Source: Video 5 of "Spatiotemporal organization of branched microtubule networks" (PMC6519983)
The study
The authors use Xenopus laevis egg extract (cell-free cytoplasm) to study branching microtubule nucleation, in which new microtubules form from the sides of existing ones. They combine imaging, simulations and changes in the supply of proteins already known to take part, including TPX2 and the augmin complex.

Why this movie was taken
It compares extracts with different amounts of TPX2 or augmin. Four labelled panels: top left, buffer addition or control depletion; top right, 260 nM recombinant TPX2 added (9.6x); bottom left, TPX2 partially depleted (to 20% of control); bottom right, augmin partially depleted (to 20% of control). ID means immunodepletion. All contain 10 µM RanQ69L to induce branching and vanadate to stop motor-driven sliding. Red is Cy5-tubulin (microtubules); green is EB1-mCherry, pseudo-coloured, marking growing plus-ends. TIRF microscopy, acquired at 2 s intervals. The printed clock runs from 100 to 1278 s; 0 s is the start of the reaction. A wholly black panel has no image displayed at that time. Scale bar 10 µm.

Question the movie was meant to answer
Does changing the amount of TPX2 or augmin affect when and how branched microtubule networks form, and if so how?

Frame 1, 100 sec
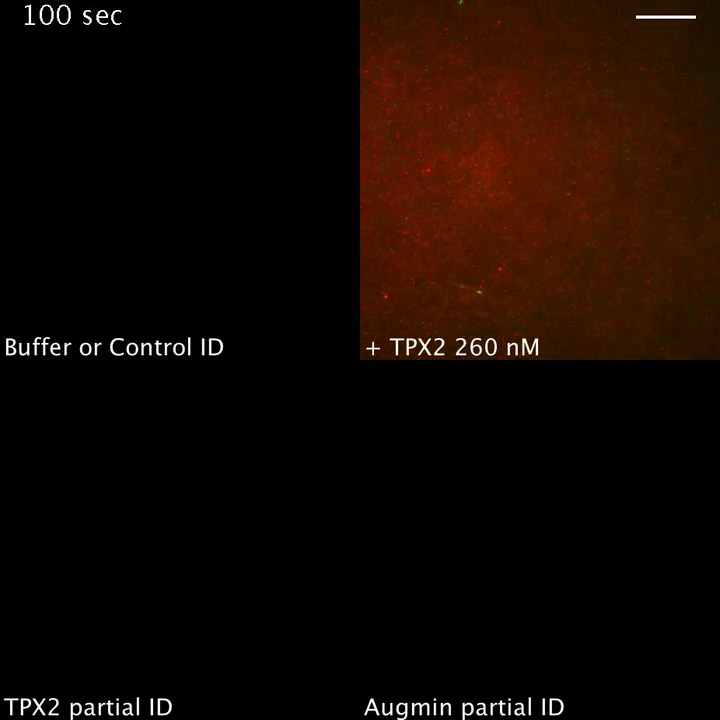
Xenopus egg extract is undiluted cytoplasm that can build microtubules without a cell. From other work, RanQ69L, locked in its GTP state, frees TPX2 from importins. TPX2 and augmin then act on the side of an existing microtubule, where augmin recruits the γ-tubulin ring complex, and a daughter grows out at a shallow angle with the mother's polarity. Each daughter can become a mother, so one filament can seed a fan-shaped network. EB1 binds the growing plus-end, so each comet counts one growing microtubule and gives its direction, while vanadate blocks motors so that growth and nucleation, not sliding, shape the network. The experiment varies TPX2 or augmin supply to ask which one sets when branching starts and how fast it multiplies.

At 100 s, the extract with added TPX2 is at or near the founding stage. Most tubulin still appears as diffuse haze and specks, probably unpolymerised subunits and small aggregates. One short, faint microtubule carries an EB1 comet at its tip, so it is growing, and a second EB1 spot sits at the field's edge. No branches are visible. The other three conditions are not yet displayed, so their blackness says nothing about whether microtubules are present.

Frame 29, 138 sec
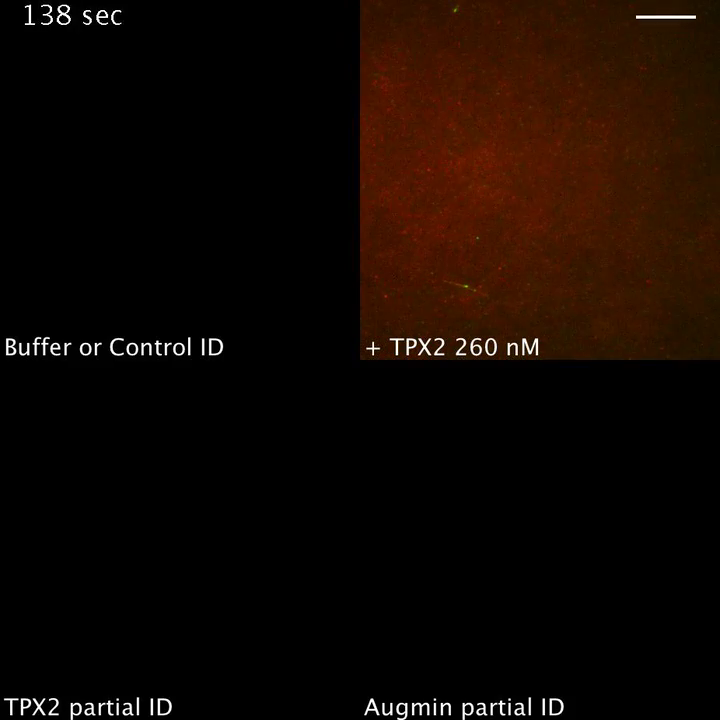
The extract with added TPX2 has probably already made its first branch. The founding microtubule's plus-end adds about 1.5 µm by 118 s and then stalls at roughly 7 µm as its EB1 fades. Meanwhile, from 106–110 s, a faint EB1 signal appears at the founder's rear and travels steadily along the lattice at about 6 µm/min. It brightens at 130 s and is nearly halfway along by 138 s, when a second, weaker EB1 spot shows ahead of it. The stalled tip still lies beyond both, which argues against simple shrinkage and rescue of the mother's own end. A daughter nucleated on the mother's oldest lattice and growing almost parallel to it fits better, as expected if TPX2 and augmin place γ-tubulin there. No separate branch is resolved yet, so a second microtubule settling alongside remains possible.

Elsewhere, an EB1 comet lies just inside the edge and other EB1 spots show no clear filament, so nucleation is still rare despite abundant TPX2. The other conditions are not yet displayed, so no comparison of timing is possible.

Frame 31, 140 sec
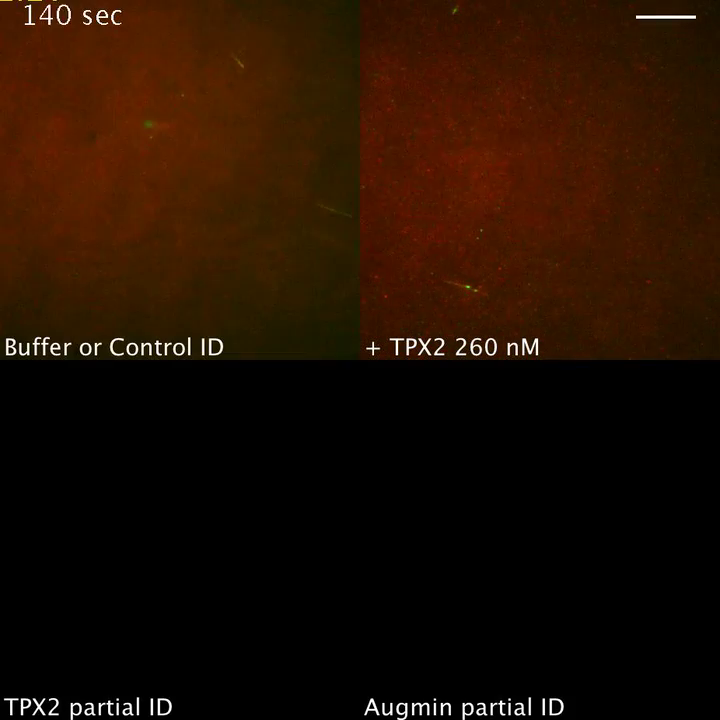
The control extract, shown for the first time, already contains microtubules but no visible branches. Two separate filaments, roughly 3 and 6 µm long, lie far apart with no side growth resolved. Both must have formed before display began, so founding microtubules do not require extra TPX2. They probably arise by rare spontaneous or γ-tubulin-based nucleation away from any mother. A blurred EB1 patch with a faint tubulin tail is probably an out-of-focus aggregate or microtubule.

With added TPX2, the founding filament carries two EB1 spots: the bright one about halfway along, and a weaker one roughly 1.4 µm ahead of it. Faint lattice continues more than 2 µm past both to the mother's stalled tip, so neither spot is likely to be that tip resuming growth. Two growing plus-ends within one line imply at least two microtubules overlapping the mother, which strengthens the case for parallel daughters. TPX2 may therefore be speeding branching, but one filament proves little, and both depletions remain undisplayed.

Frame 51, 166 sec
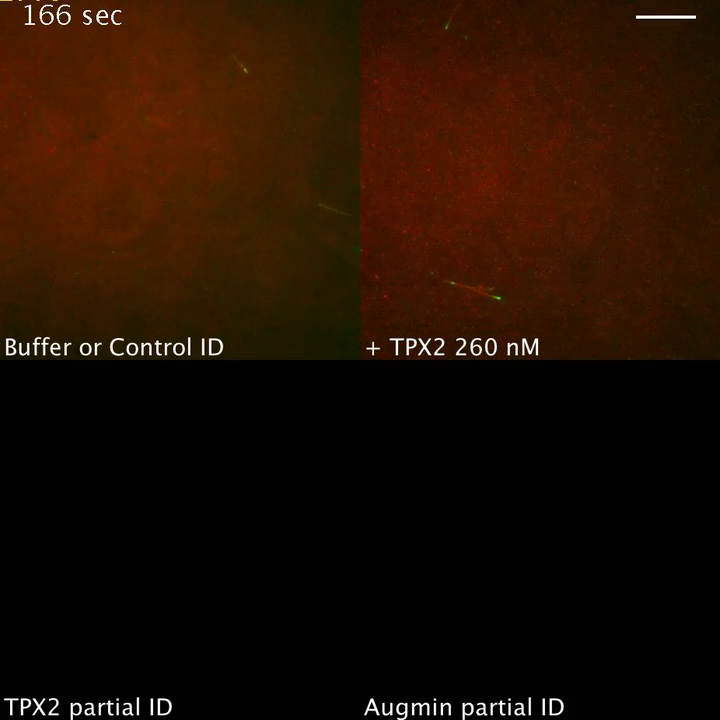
With added TPX2, the founding filament has now become a small branched structure. By 154 s its two EB1 comets lie on separate, slightly diverging tips, and by 166 s a short side arm stands off the main line. The shared origin, shallow angle and common direction strongly favour daughter nucleation over a microtubule settling alongside. The leading tip advances at roughly 9 µm/min, while EB1 dims on the side arm, so that plus-end may be slowing or leaving the TIRF field. At 164 s a new EB1 spot appeared on the lattice near the filament's rear, probably another daughter starting on older lattice, though it has not yet clearly moved. The microtubule at the field's edge has grown inward about 3 µm, still unbranched.

In the control extract, the shorter filament lengthens by only about 1 µm. The longer one has a weak EB1 spot near one end, but neither shows a branch. This fits TPX2 hastening branching, though founders differ in age and are few.

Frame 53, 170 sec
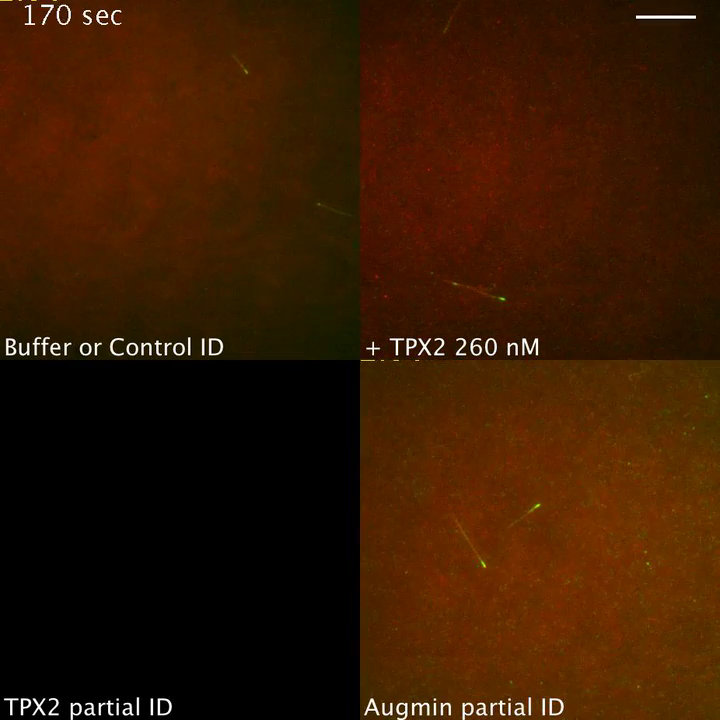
With augmin cut to about 20% of control, the extract still makes founding microtubules. In its first displayed frame, two separate filaments, roughly 10 and 6 µm long, each carry one bright EB1 comet at one end and no resolved side growth. Both appear to be elongating, so losing most augmin does not prevent founder formation or EB1 loading at plus-ends. This fits augmin acting mainly later, when γ-tubulin is recruited to a mother's side, but founders this young cannot yet show that branching is delayed.

With added TPX2, the leading plus-end gains a little under 1 µm, and the rear EB1 spot shifts about 0.5 µm in the same direction. That small step favours a daughter growing with the mother's polarity, though the interval is short. EB1 is now barely detectable on the side arm and on the microtubule at the field's edge, suggesting that those ends have paused or left the TIRF field. The control filaments barely change and remain unbranched.

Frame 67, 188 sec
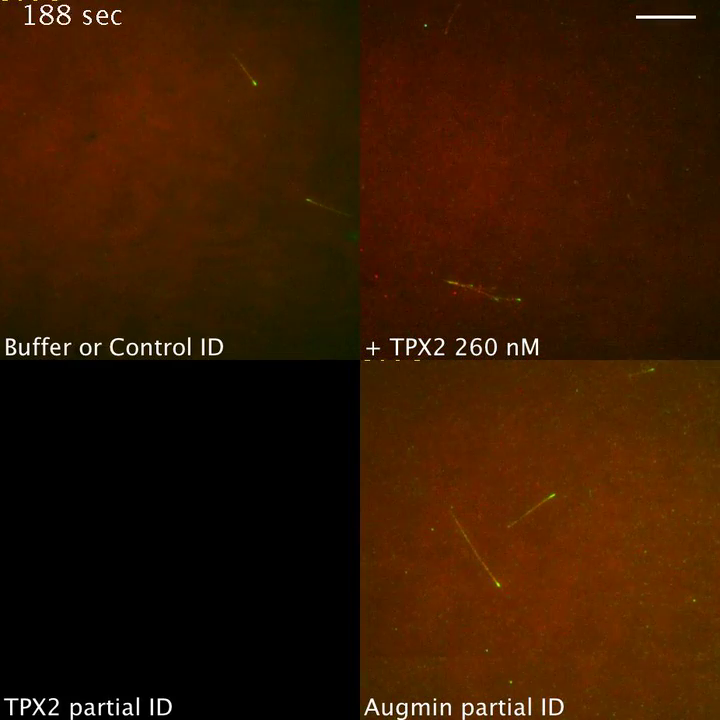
With extra TPX2, branching is now multiplying on the founding structure while the other displayed extracts only elongate their founders. By 186–188 s, EB1 marks the leading tip and several sites back along the lattice, including its oldest part, where 170 s showed essentially one rear spot. This fits several daughters starting on one mother, probably because abundant TPX2 loads the lattice with branching sites soon after it forms. Some spots have not yet moved clearly, so their number is uncertain. The lone microtubule near the edge is still unbranched, so branching remains chancy.

With augmin reduced, two founders lengthen to about 15 and 9 µm, their tips advancing roughly 11–14 µm/min, and a third microtubule near the edge gains a clear comet. None shows side growth, so the shortage spares elongation, and plenty of lattice goes unused. Both control founders also grow about 2 µm, unbranched; augmin loss therefore cannot yet be distinguished from control in branching, but added TPX2 can.

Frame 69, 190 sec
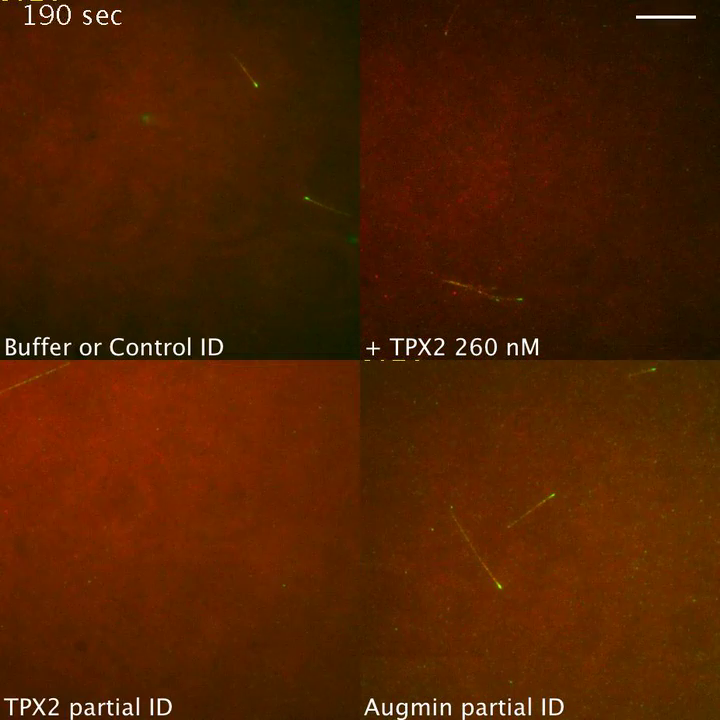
With TPX2 cut to about 20% of control, the extract still supports a long founding microtubule. In this condition's first displayed frame, a single straight filament crosses the corner of the field, with roughly 12 µm in view and no side growth resolved. It runs out of the field at both ends, so its full length, its polarity and whether its plus-end is growing cannot be read. The rest of the field holds only diffuse tubulin and specks. Founder formation and elongation therefore do not need normal TPX2. So much bare lattice is what scarce branching sites would produce, but the unbranched control and augmin-depleted filaments look similar, so a TPX2-specific delay is not yet shown.

In the other extracts, 2 s brings little beyond continued elongation of a few tenths of a micrometre at the bright EB1 tips. With added TPX2, EB1 along the founder's older lattice is weaker, so some rear spots may have been transient binding rather than established daughters.

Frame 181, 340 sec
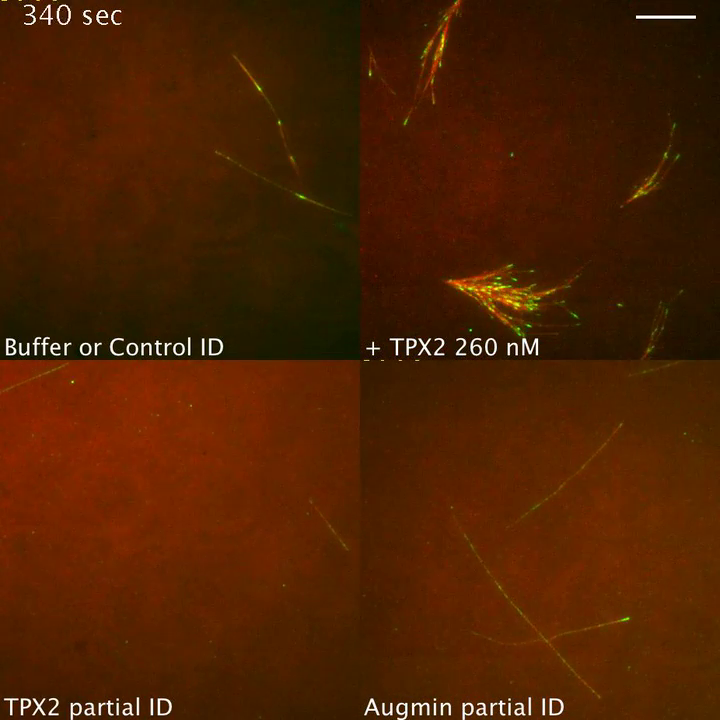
Branching with extra TPX2 has become self-multiplying: the founder is now a fan with dozens of EB1 comets, nearly all directed away from a vertex that stayed at its old rear end. That shared polarity, with motors blocked, points to repeated daughter nucleation. A second founder, a lone microtubule at 218 s, gained EB1 near its rear by 266 s and is now a small fan. Oldest lattice branching first would fit TPX2 needing time to accumulate there, with excess shortening the wait.

The control has started more slowly. Between about 262 and 285 s, EB1 comets set out from near the rear of both founders and have since run forward at roughly 5–9 µm/min while the tubulin behind them brightens. These are probably parallel daughters, though no arms are resolved. A second filament, about 9 µm long, appeared at the upper founder's far end within one 2 s step, so it settled there and did not grow from it.

With augmin reduced, founders reach about 40 and 26 µm without resolved branches. A third filament about 13 µm long came into view in under 20 s, too fast for growth, then extended across the longest one, so their crossing is not a branch. With TPX2 reduced, a new microtubule appeared just inside the edge and grew inward, also unbranched. Both depletions now seem to lag control, though founders are few.

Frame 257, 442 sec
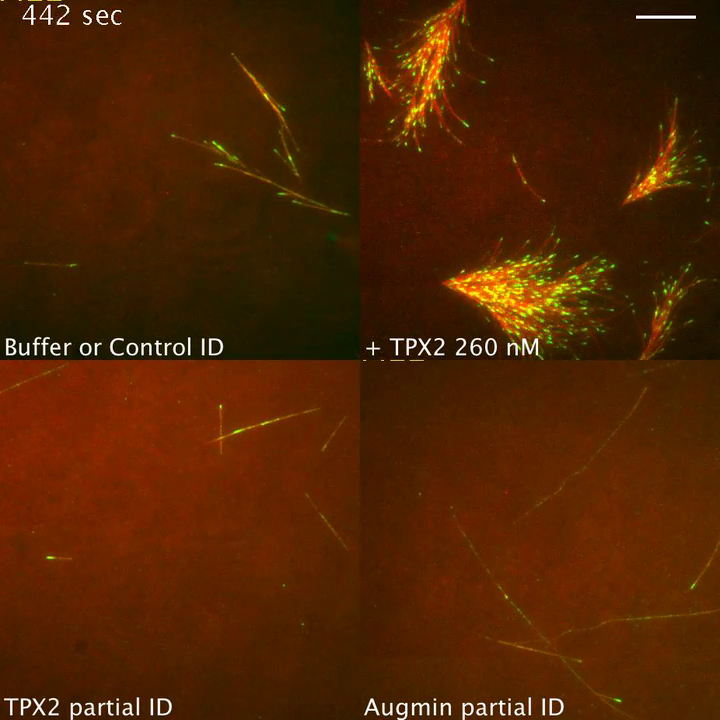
Control extract has now clearly begun branching, minutes behind the extract with added TPX2. The parallel EB1 comets seen at 340 s were probably daughters, since by 442 s both founders split into shallow-angled arms. The lower founder's arms share its direction. At the upper founder, the filament that settled at its far end is antiparallel: its comets run back toward the founder's rear, and arms of both polarities now interleave.

With extra TPX2, the oldest fan gains many EB1 comets and fills in densely while its reach grows only from about 24 to 28 µm, so nucleation on existing lattice outpaces outward extension. A new founder also appears, so founding and branching run in parallel.

With augmin reduced, the first daughters may be starting: mid-lattice EB1 and an apparently forked tip mark the longest filament. A microtubule also grew from near another founder's rear at roughly 11 µm/min, in that founder's direction.

With TPX2 reduced, a line about 19 µm long appeared within roughly 10 s, too fast for growth, so it settled from solution. From about 426 s two or more EB1 comets move along it in one direction and could be early daughters, but its steep crossing with another filament is not a branch. Both depletions lag control.

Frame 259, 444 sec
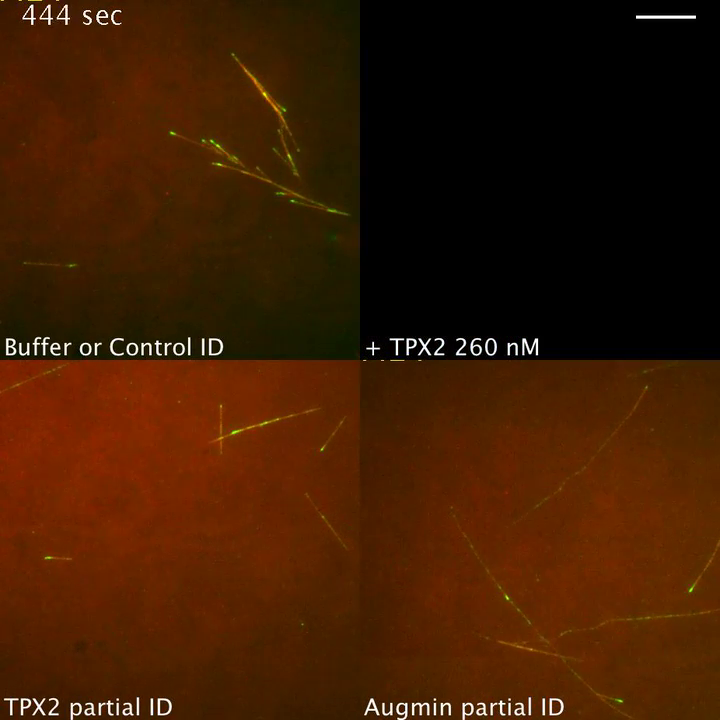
The added-TPX2 recording simply ends here: its display goes blank within one 2 s step, and dense fans cannot depolymerise that fast. Its last view, at 442 s, is therefore the endpoint for comparison: several separate fans, the oldest carrying a great many EB1 comets, while control had only a few arms.

Control keeps branching. EB1 tips on its arms advance a few tenths of a micrometre, and short arms show more clearly along the lower founder's older lattice, at shallow angles and with its polarity.

With augmin reduced, the mid-lattice EB1 spot persists and shifts slightly toward the leading end, where the fork also remains. Both modestly strengthen the case for first daughters. The shorter filament crossing nearby still shows two lines, the faint founder and the brighter microtubule that grew from near its rear; EB1 dims at the brighter one's tip, so that end may be pausing.

With TPX2 reduced, comets creep forward, including one along the multi-comet line, but no side arm is resolved.

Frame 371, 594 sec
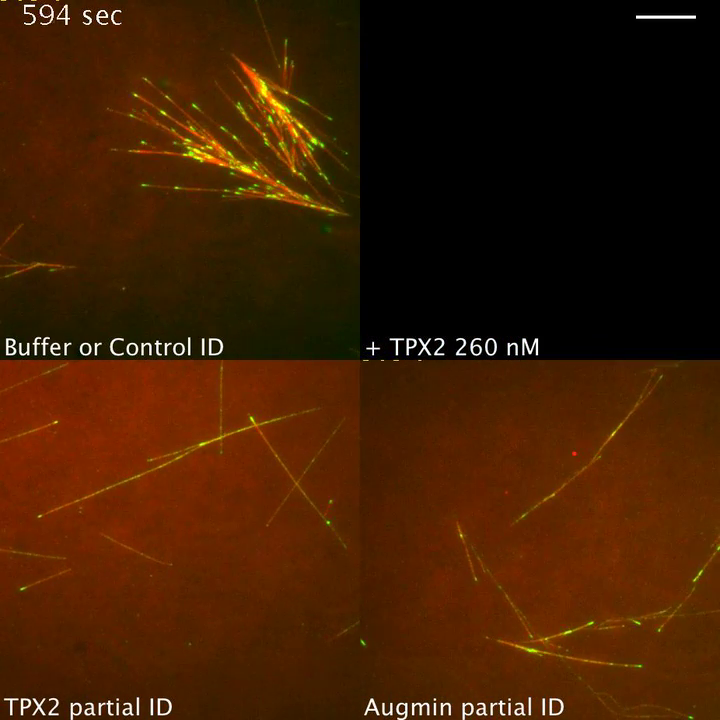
Control extract has entered its self-multiplying phase. Between 444 and 594 s its sparse founders become dense fans with dozens of EB1 comets, while the lower fan's reach grows only from about 33 to 43 µm. As with added TPX2, nucleation on existing lattice outpaces extension, but minutes later. The upper mass is two fans of opposite polarity, from the founder and from the filament that settled against it, now interleaved. A further founder near the edge also forks.

With augmin reduced, branching is now clear but sparse. EB1 comets start near the rear of the upper founder from about 452 s and run forward. On the longest filament a mid-lattice arm shows by 484 s, and EB1 near its rear at about 516 s has since become a shallow-angled daughter about 10 µm long. Other filaments carry several comets and apparent arms, though some overlaps may be crossings.

With TPX2 reduced, the best candidate is one shallow arm on a roughly 50 µm line, whose second half came into view within seconds, probably by settling. The arm's comet can be followed back to the first-settled, older part of the line, and later comets start there too. Other filaments mostly elongate and cross. Scarce TPX2 probably leaves lattice poorly loaded with branching sites; scarce augmin probably limits recruitment of γ-tubulin there. Both delay amplification without blocking growth.

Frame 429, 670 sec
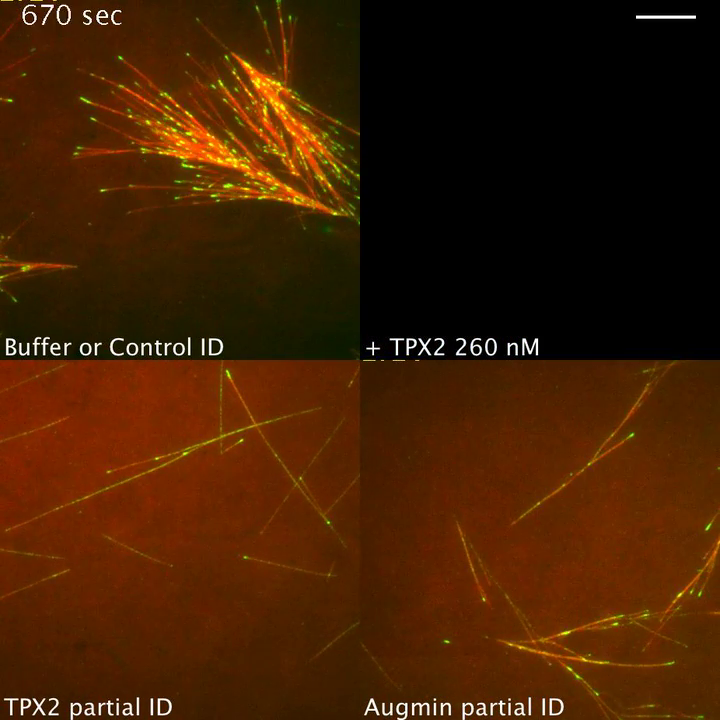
Control extract keeps amplifying because each daughter adds lattice on which more daughters can start. Between 594 and 670 s its interleaved fans fill in and the number of visible EB1 comets nearly doubles, while the outermost tips of the lower fan gain only about 6 µm. Each fan's vertex stays put and its comets still point away from it, so the upper mass keeps two opposed polarities. The edge founder has become a small fan too.

With augmin reduced, branching continues one daughter at a time. The upper filament's small side stub has become a shallow arm about 6–7 µm longer, tipped with EB1, and the lower filaments gain a few more comets and arms.

With TPX2 reduced, the candidate arm advances about 7 µm, parallel to its mother's growing tip, which strengthens the case for a true daughter. A new, isolated microtubule grows at roughly 7 µm/min and reaches about 15 µm without resolved branches. Founding and elongation therefore continue, while multiplication on existing lattice remains rare, probably because too little TPX2 is bound there.

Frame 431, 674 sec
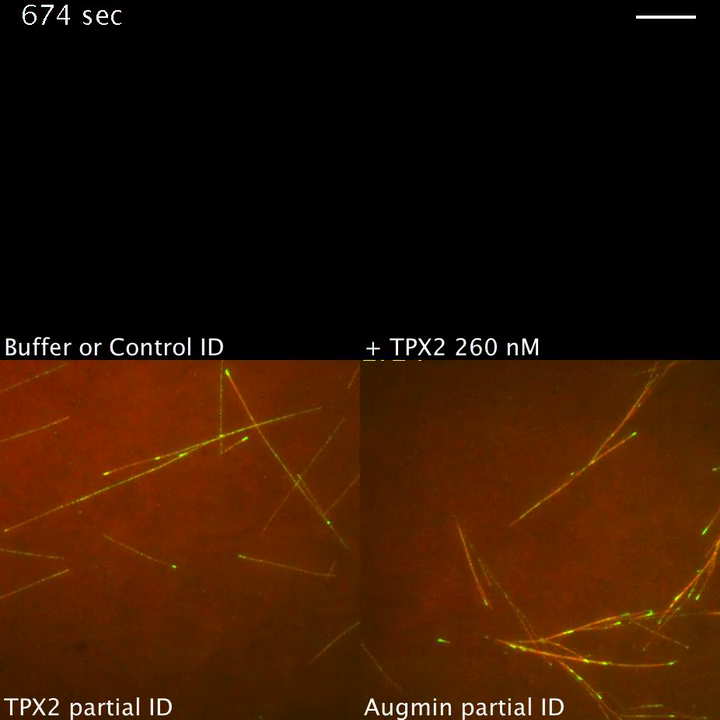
The control recording ends here: dense fans cannot depolymerise within 4 s, so its blank display is not disassembly. At its last view, 670 s, control held dense, interleaved fans from several founders and a smaller one at the edge, while both depleted extracts had only sparse filaments and a few arms. Normal TPX2 and augmin levels are therefore needed for timely amplification, though founders per condition are few.

Both depleted extracts keep elongating. With TPX2 reduced, EB1-tipped ends, including the candidate daughter's, advance about 0.5–0.9 µm, and EB1 brightens at the end of a short isolated filament as it creeps forward. No new side arm appears, so tubulin supply and plus-end growth are probably not what limits this network.

With augmin reduced, the upper arm's tip gains about 0.7 µm, and an EB1 spot appears on the mother filament behind the fork. It could be another daughter starting, but brief EB1 binding is equally possible until it moves.

